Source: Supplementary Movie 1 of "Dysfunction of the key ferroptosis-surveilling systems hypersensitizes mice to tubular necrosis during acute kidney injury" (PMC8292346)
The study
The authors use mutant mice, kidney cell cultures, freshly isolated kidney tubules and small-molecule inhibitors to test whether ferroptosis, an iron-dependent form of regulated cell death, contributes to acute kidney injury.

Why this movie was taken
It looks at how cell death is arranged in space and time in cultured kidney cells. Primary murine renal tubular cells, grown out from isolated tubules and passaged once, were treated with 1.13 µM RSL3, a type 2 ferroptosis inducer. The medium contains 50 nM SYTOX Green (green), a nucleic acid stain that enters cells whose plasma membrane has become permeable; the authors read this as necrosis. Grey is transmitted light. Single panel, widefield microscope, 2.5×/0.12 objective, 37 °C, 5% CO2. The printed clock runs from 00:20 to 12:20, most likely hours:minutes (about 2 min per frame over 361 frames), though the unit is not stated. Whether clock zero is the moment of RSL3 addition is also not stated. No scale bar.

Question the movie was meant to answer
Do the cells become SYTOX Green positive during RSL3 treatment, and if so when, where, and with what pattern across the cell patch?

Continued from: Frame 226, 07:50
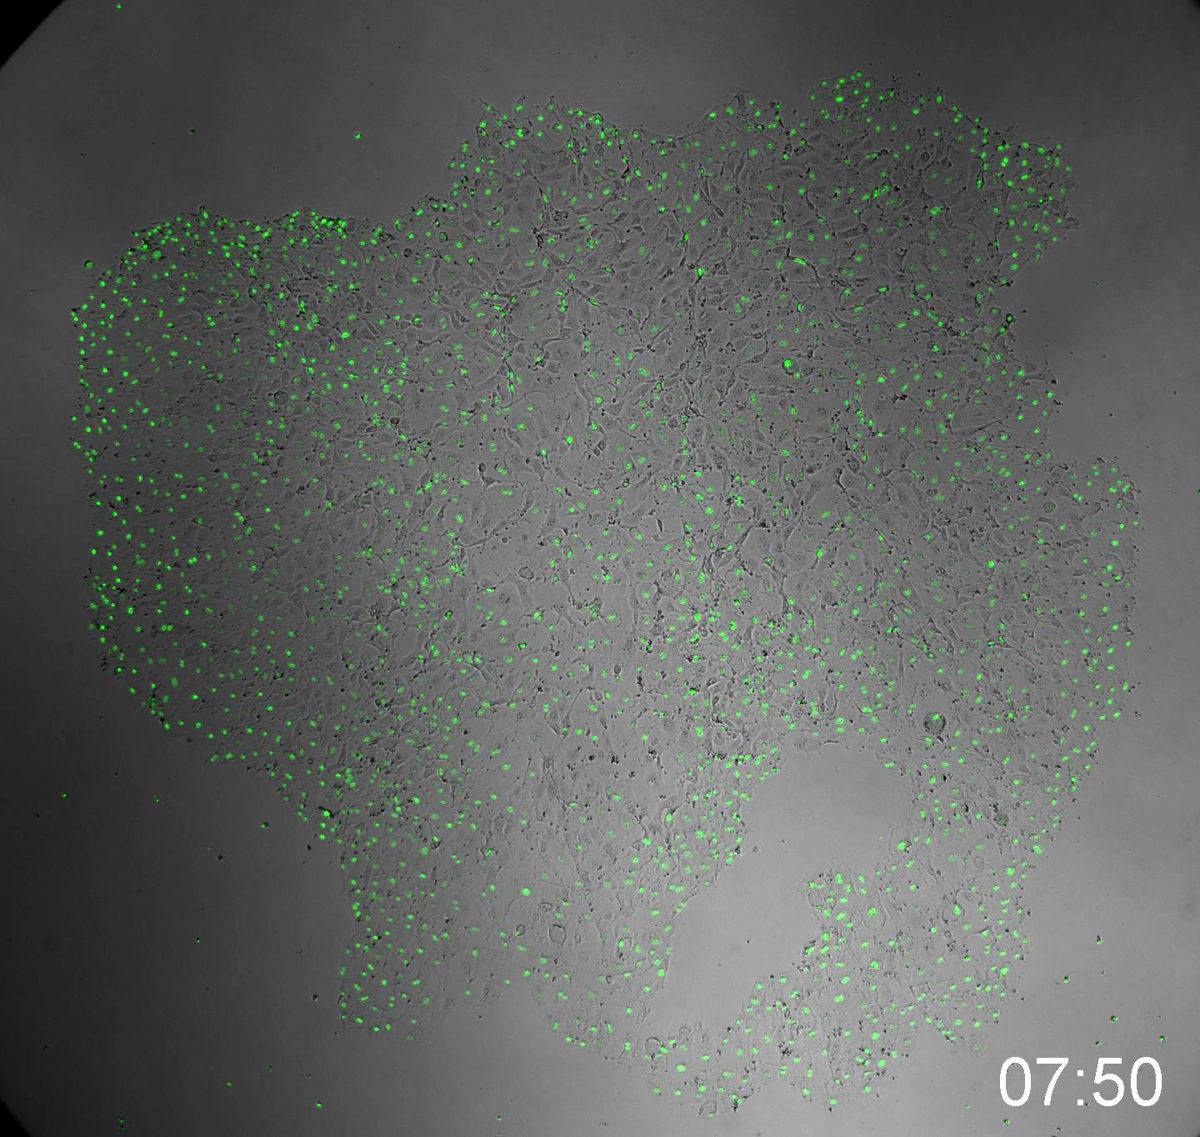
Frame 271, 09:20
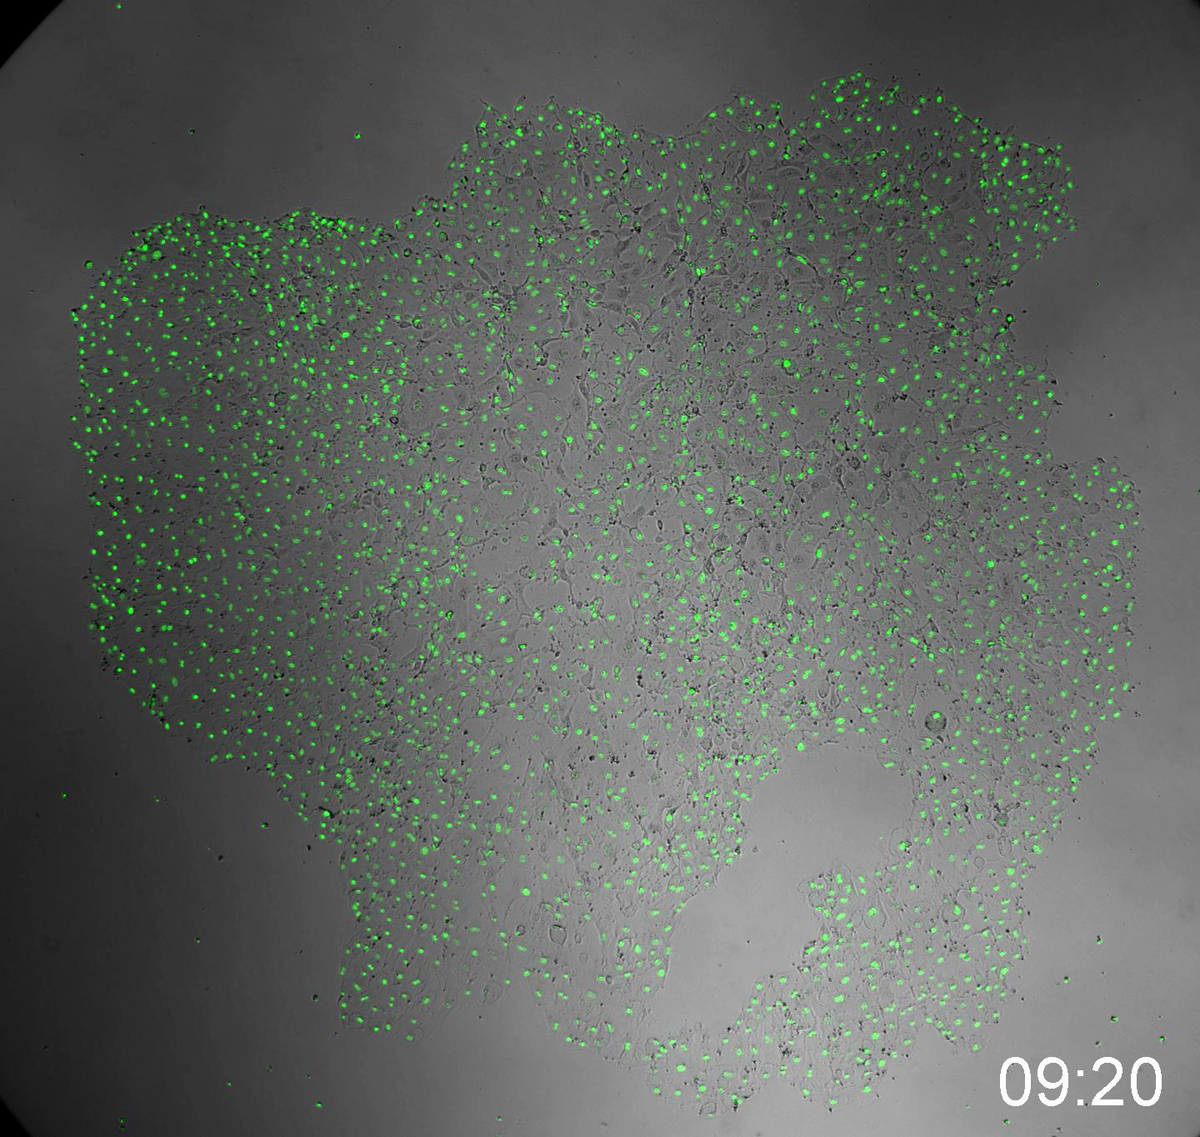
The death wave is now consuming the last dye-excluding parts of the epithelium. In the left lobe, the surviving strip between the rim and the left-central cluster closes mostly by about 08:40, with faint new nuclei that then brighten, so the two zones merge into a nearly continuous field of SYTOX-positive cells. The right side and upper lobes also fill in. Dye-excluding cells persist mainly in the upper-central and right-central interior, where cells with distinct outlines remain between positives.

Closure from both sides fits lethal lipid peroxidation passing between neighbours. Yet the central sheet fills through scattered additions, so differing cell-autonomous resistance to GPX4 loss, such as a stronger FSP1–coenzyme Q10 defence, could also explain the late survivors.

In the left and central sheet, cell outlines fade as nuclei load dye, probably because ruptured cells lose contents and flatten into ghosts. Their nuclei stay in place, so the dead sheet remains attached.

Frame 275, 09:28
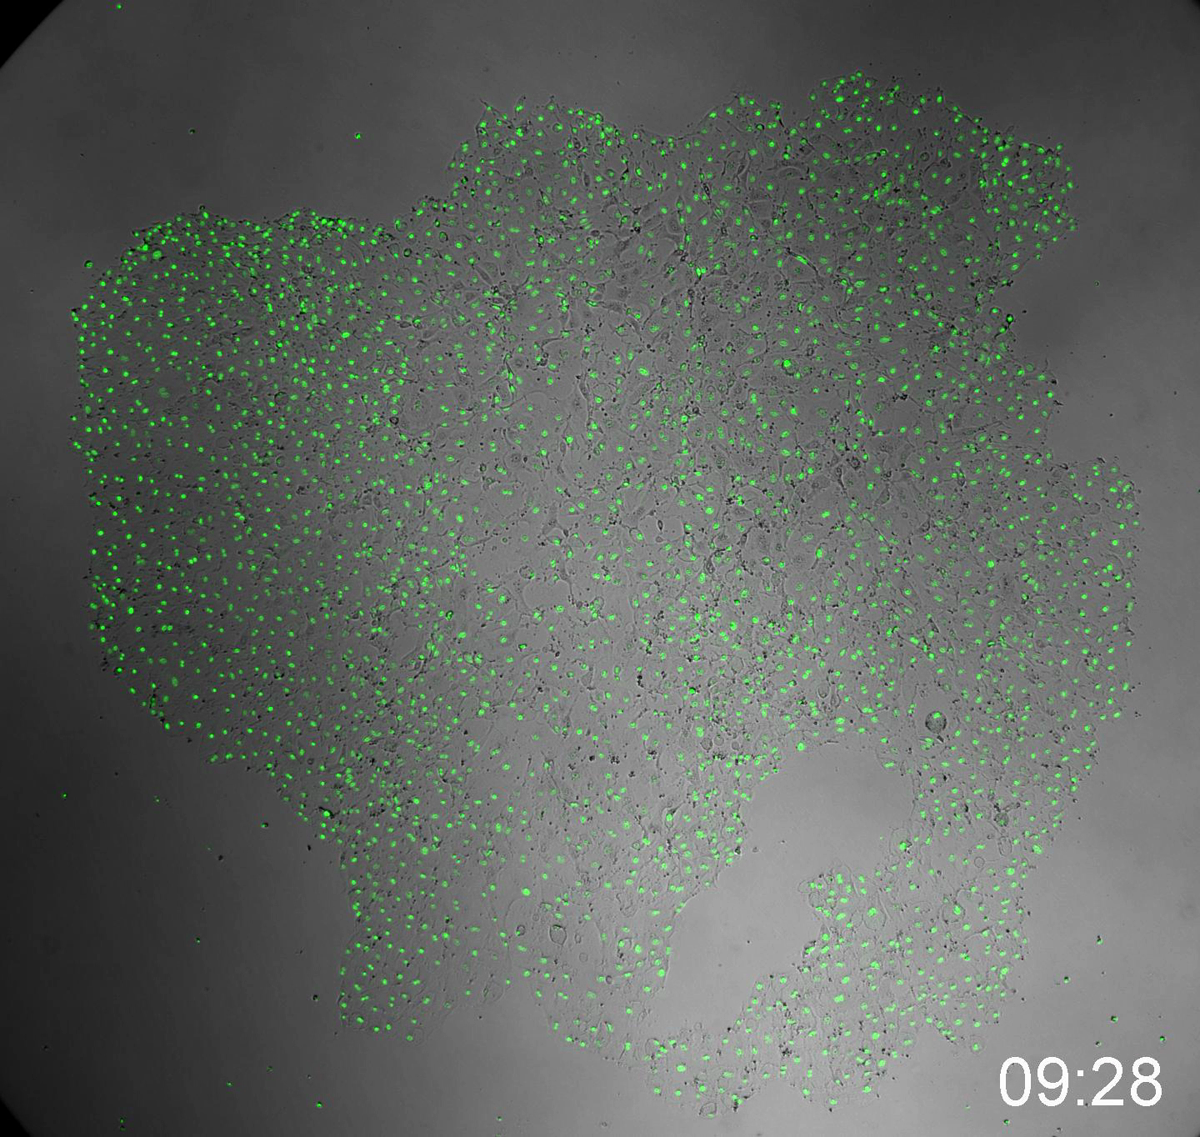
The epithelium continues its late phase of membrane failure, and over these eight clock minutes a few dozen more nuclei begin to take up dye, all faintly. They are spread through the upper-central, right-central and remaining left interior rather than bunched, so no group of cells fails together. The upper-central and right-central interior still holds cells with distinct outlines and no SYTOX-positive nucleus. The already positive nuclei keep their places across the sheet.

This sets a limit on speed: death is not sweeping through the remaining cells within minutes, even though many of them directly border dead ones. Contact with a ruptured neighbour is therefore not enough to kill a cell at once. The scatter of the newest positives fits staggered failure of each cell's own defences; if lipid peroxidation does spread between cells, it probably needs longer to exhaust the recipient. Eight minutes is too short to choose between them.

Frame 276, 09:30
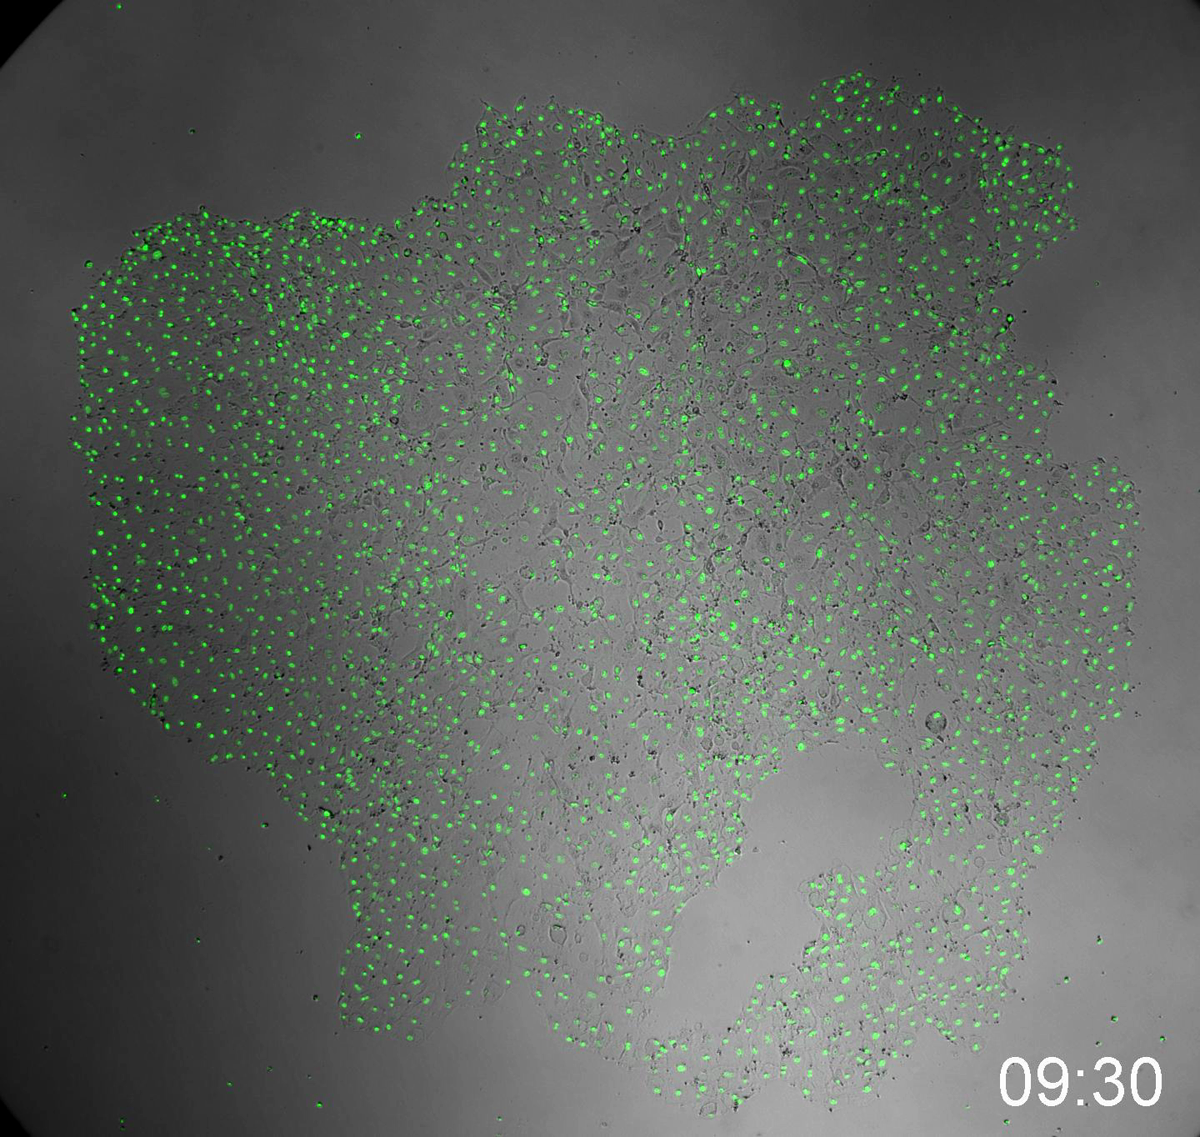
The epithelium adds only a scatter of faint new positives over these two clock minutes, no more than about twenty and close to the limit of detection, while most cells with distinct outlines in the upper-central and right-central sheet still exclude SYTOX. The death wave has therefore not stopped; one frame step is simply short compared with the tens of minutes a nucleus takes to load dye.

The standing pattern does bear on an earlier idea. Away from the borders, crowding has not sorted the living from the dead: most cells in the packed left lobe have leaked, but so have most of the very broad cells in the middle of the sheet, and the upper-central survivors lie where nuclear spacing is intermediate. If contact alone protected cells through YAP restraint, the packed lobe should have outlasted the sparse middle. Local density is therefore unlikely to explain the order inside the sheet, whatever it does at the free edge. Spread between neighbours or differences in cell state probably matter too.

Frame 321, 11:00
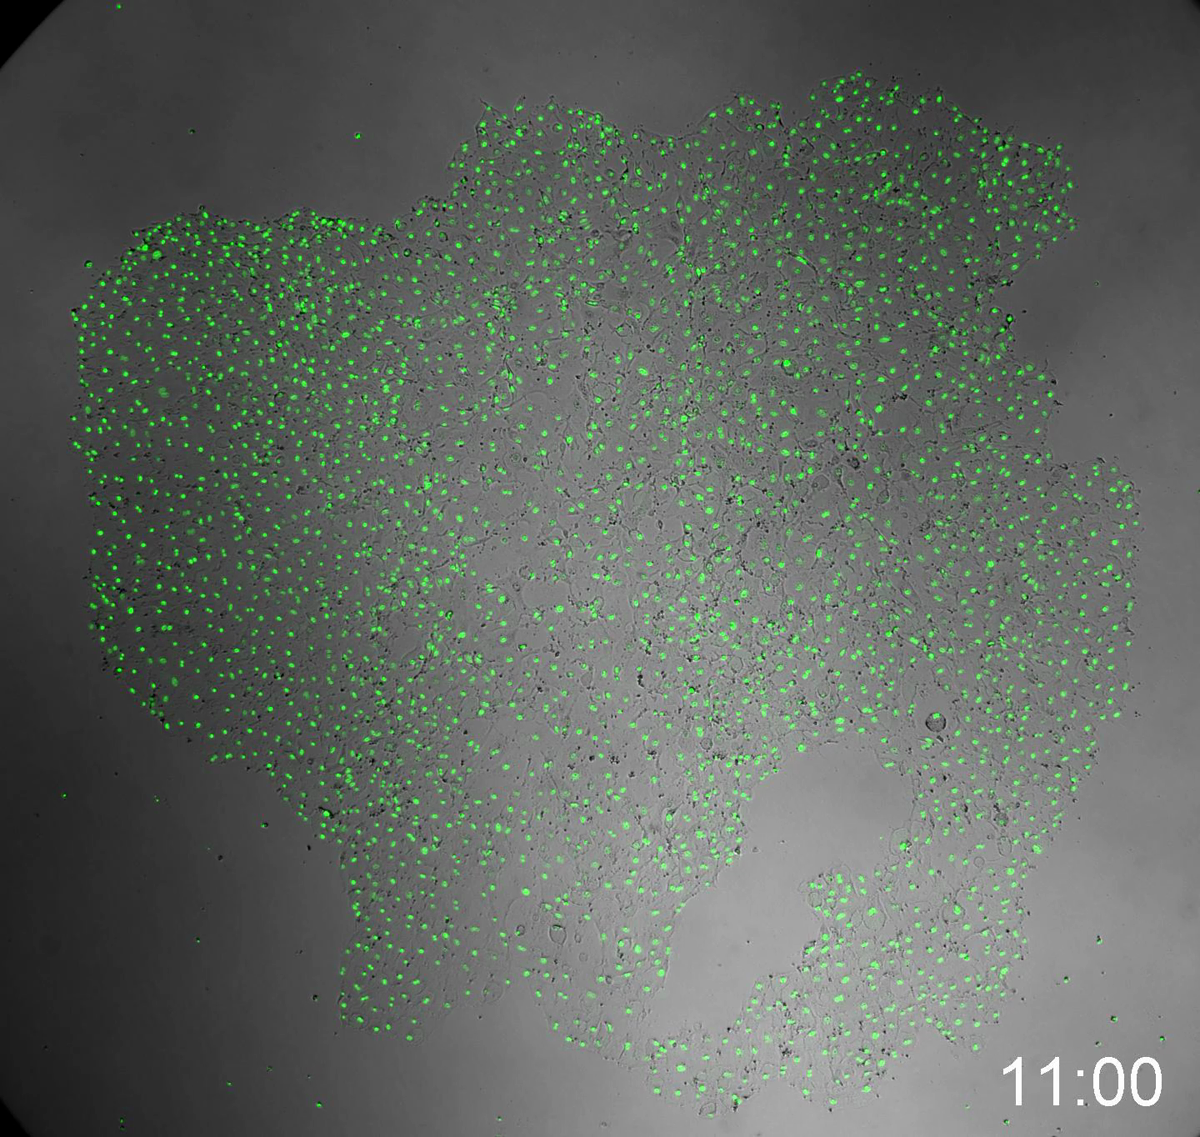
The death wave is finishing: the last interior tubular cells lose membrane integrity, leaving almost the whole epithelium SYTOX-positive. The upper centre is the latest large patch: about two-thirds of its nuclei are positive at 09:20, nearly nine in ten by 10:16 and almost all by 11:00, and most of its distinct cells flatten and lose their outlines as faint new nuclei appear among those already positive. The right-central patch and one between the lower-left tongue and the large gap finish over the same interval. Change then slows, probably because few intact cells remain, though a handful of right-central cells still have clear outlines and little or no nuclear dye at 11:00.

Most late survivors were therefore delayed rather than durably resistant. If stronger FSP1 or other antioxidant defences protected them, they only bought time, consistent with reserves running out while GPX4 stays inhibited. These cells disappear piecemeal within regions already surrounded by dead neighbours, so the ending does not separate slow spread between cells from staggered cell-autonomous failure.

The dead nuclei stay in place and the sheet keeps its margin and large gap, so even near-complete necrosis leaves the remains attached. SYTOX shows the extent of rupture, but proving ferroptosis would need rescue, for example with ferrostatin-1.

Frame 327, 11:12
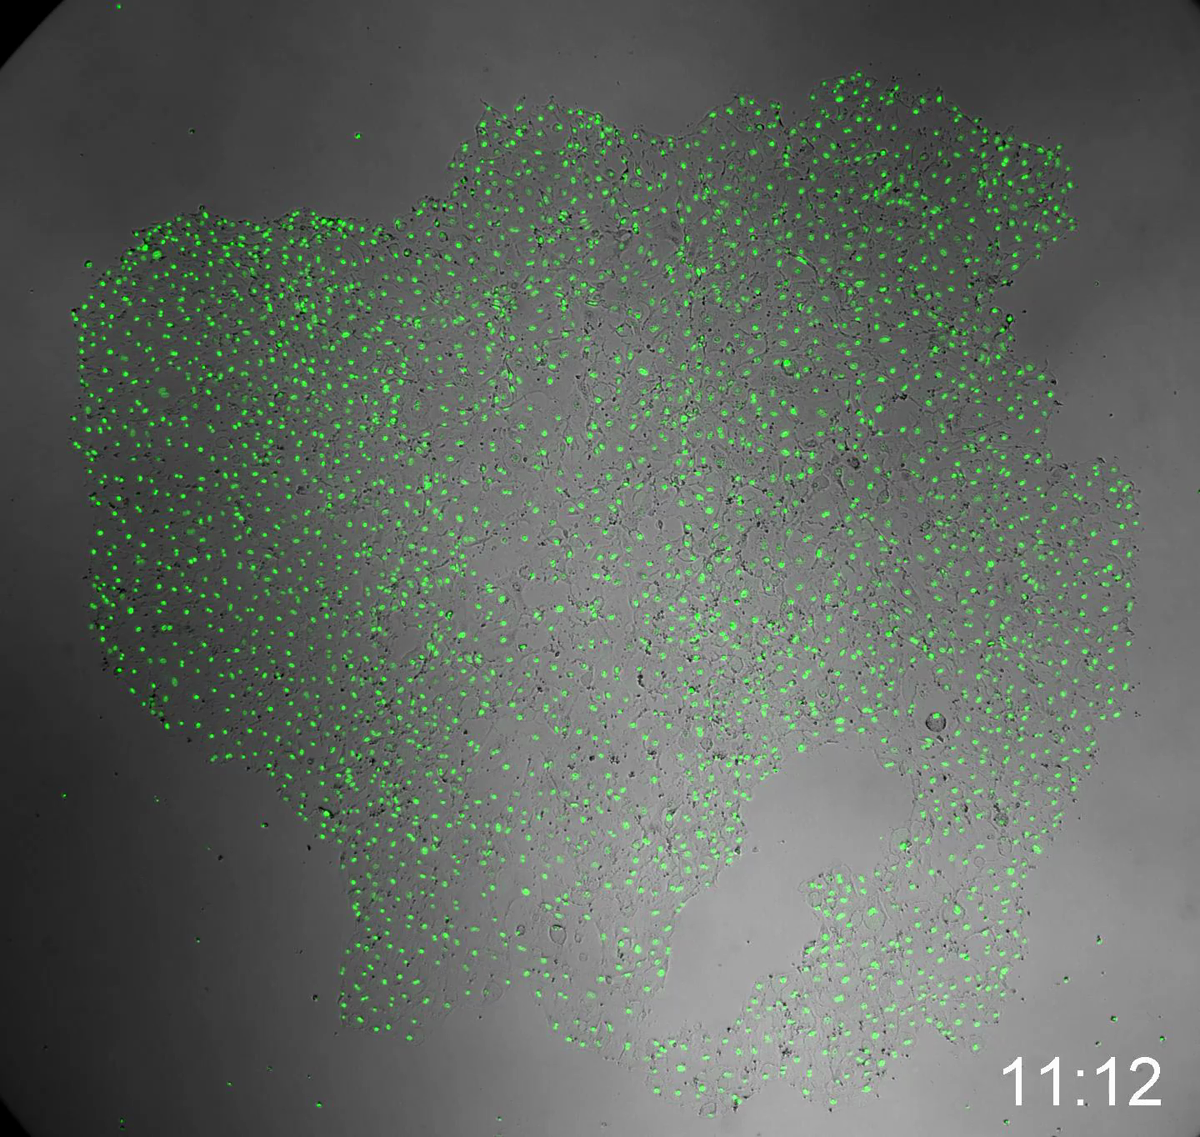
The epithelium nears a plateau of membrane failure: over these 12 clock minutes only a scatter of faint late cells takes up SYTOX, no group does, and the positive nuclei keep their places. The latest nuclei are still slowly brightening, so dye goes on loading after the killing is nearly over. Around 09:28 a few dozen cells began to load in eight minutes; now few recognisable intact cells remain, so the slowing probably reflects a lack of cells left to die rather than a delay in killing. The wider spacing of nuclei in the centre fits the broad cells that lived there and need not mark survivors.

Nuclei on the left margin, among the first to load dye, still hold it as compact spots hours later. Their DNA has therefore not been visibly dispersed, and the ghosts stay anchored to the substrate. That persistence fits necrosis without rapid nuclear breakdown, but this magnification cannot resolve finer chromatin changes or exclude other necrotic pathways.

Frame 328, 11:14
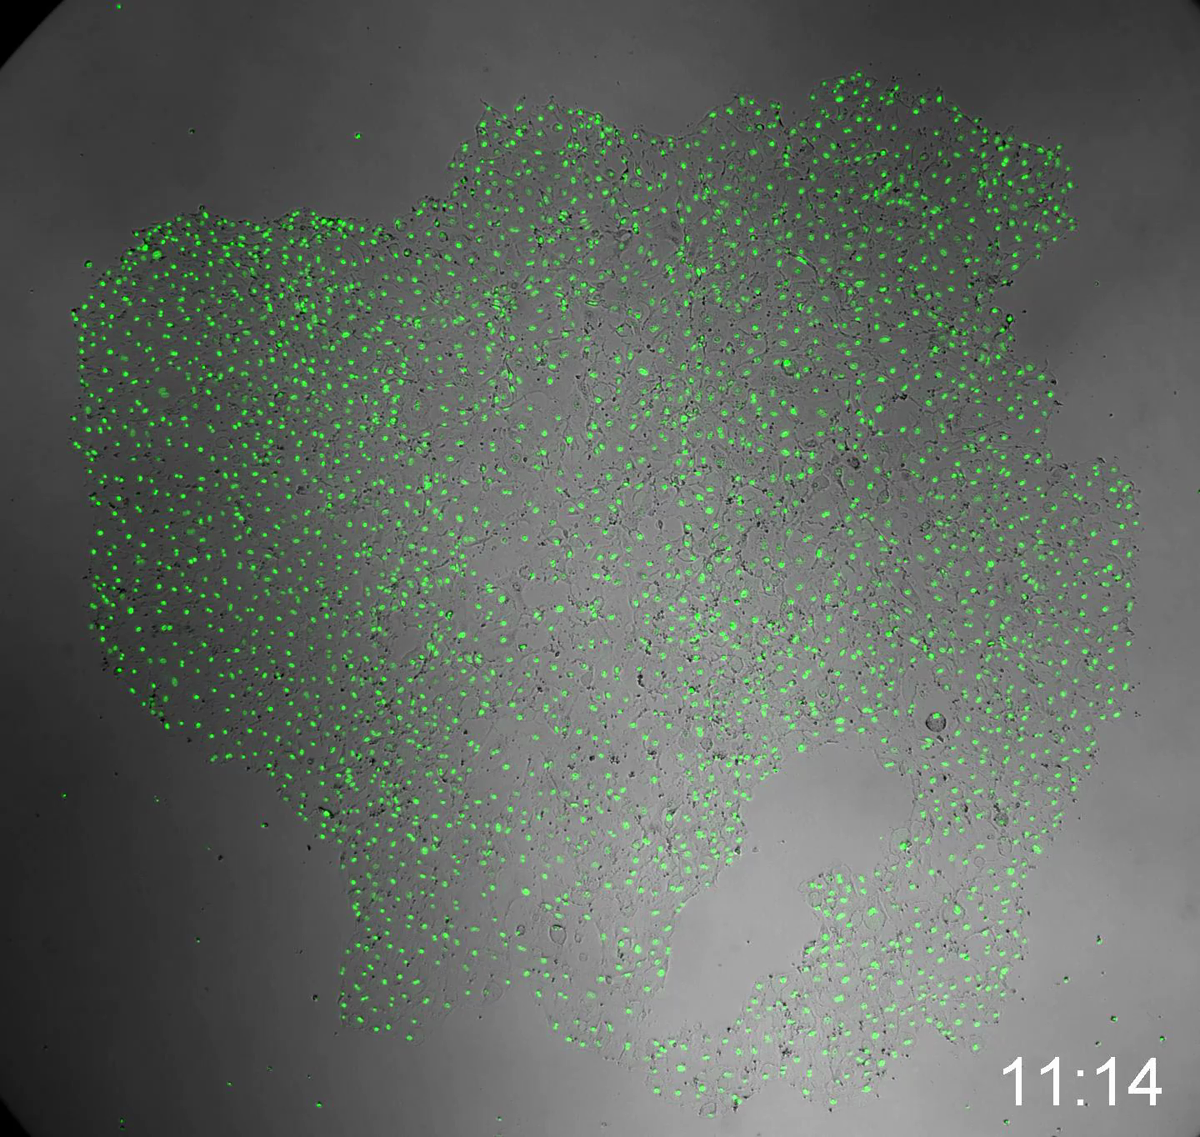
The epithelium stays on its plateau of membrane failure: over these two clock minutes no further cell visibly takes up SYTOX, and the positive nuclei keep their places. This is too short to add to the kinetics.

The remains do qualify the earlier picture of ruptured cells flattening into ghosts. Around the large gap, especially on the tongue of tissue beside it, several SYTOX-positive nuclei sit inside pale, rounded outlines that hold their shape between the two frames. These are probably swollen cell bodies or membrane blisters. In other ferroptotic cells, small membrane pores let water and ions in, so the cell balloons around rupture. A membrane can thus be leaky enough to admit dye without the whole cell envelope disintegrating. Such swelling also accompanies other forms of necrosis, so it does not identify ferroptosis here.

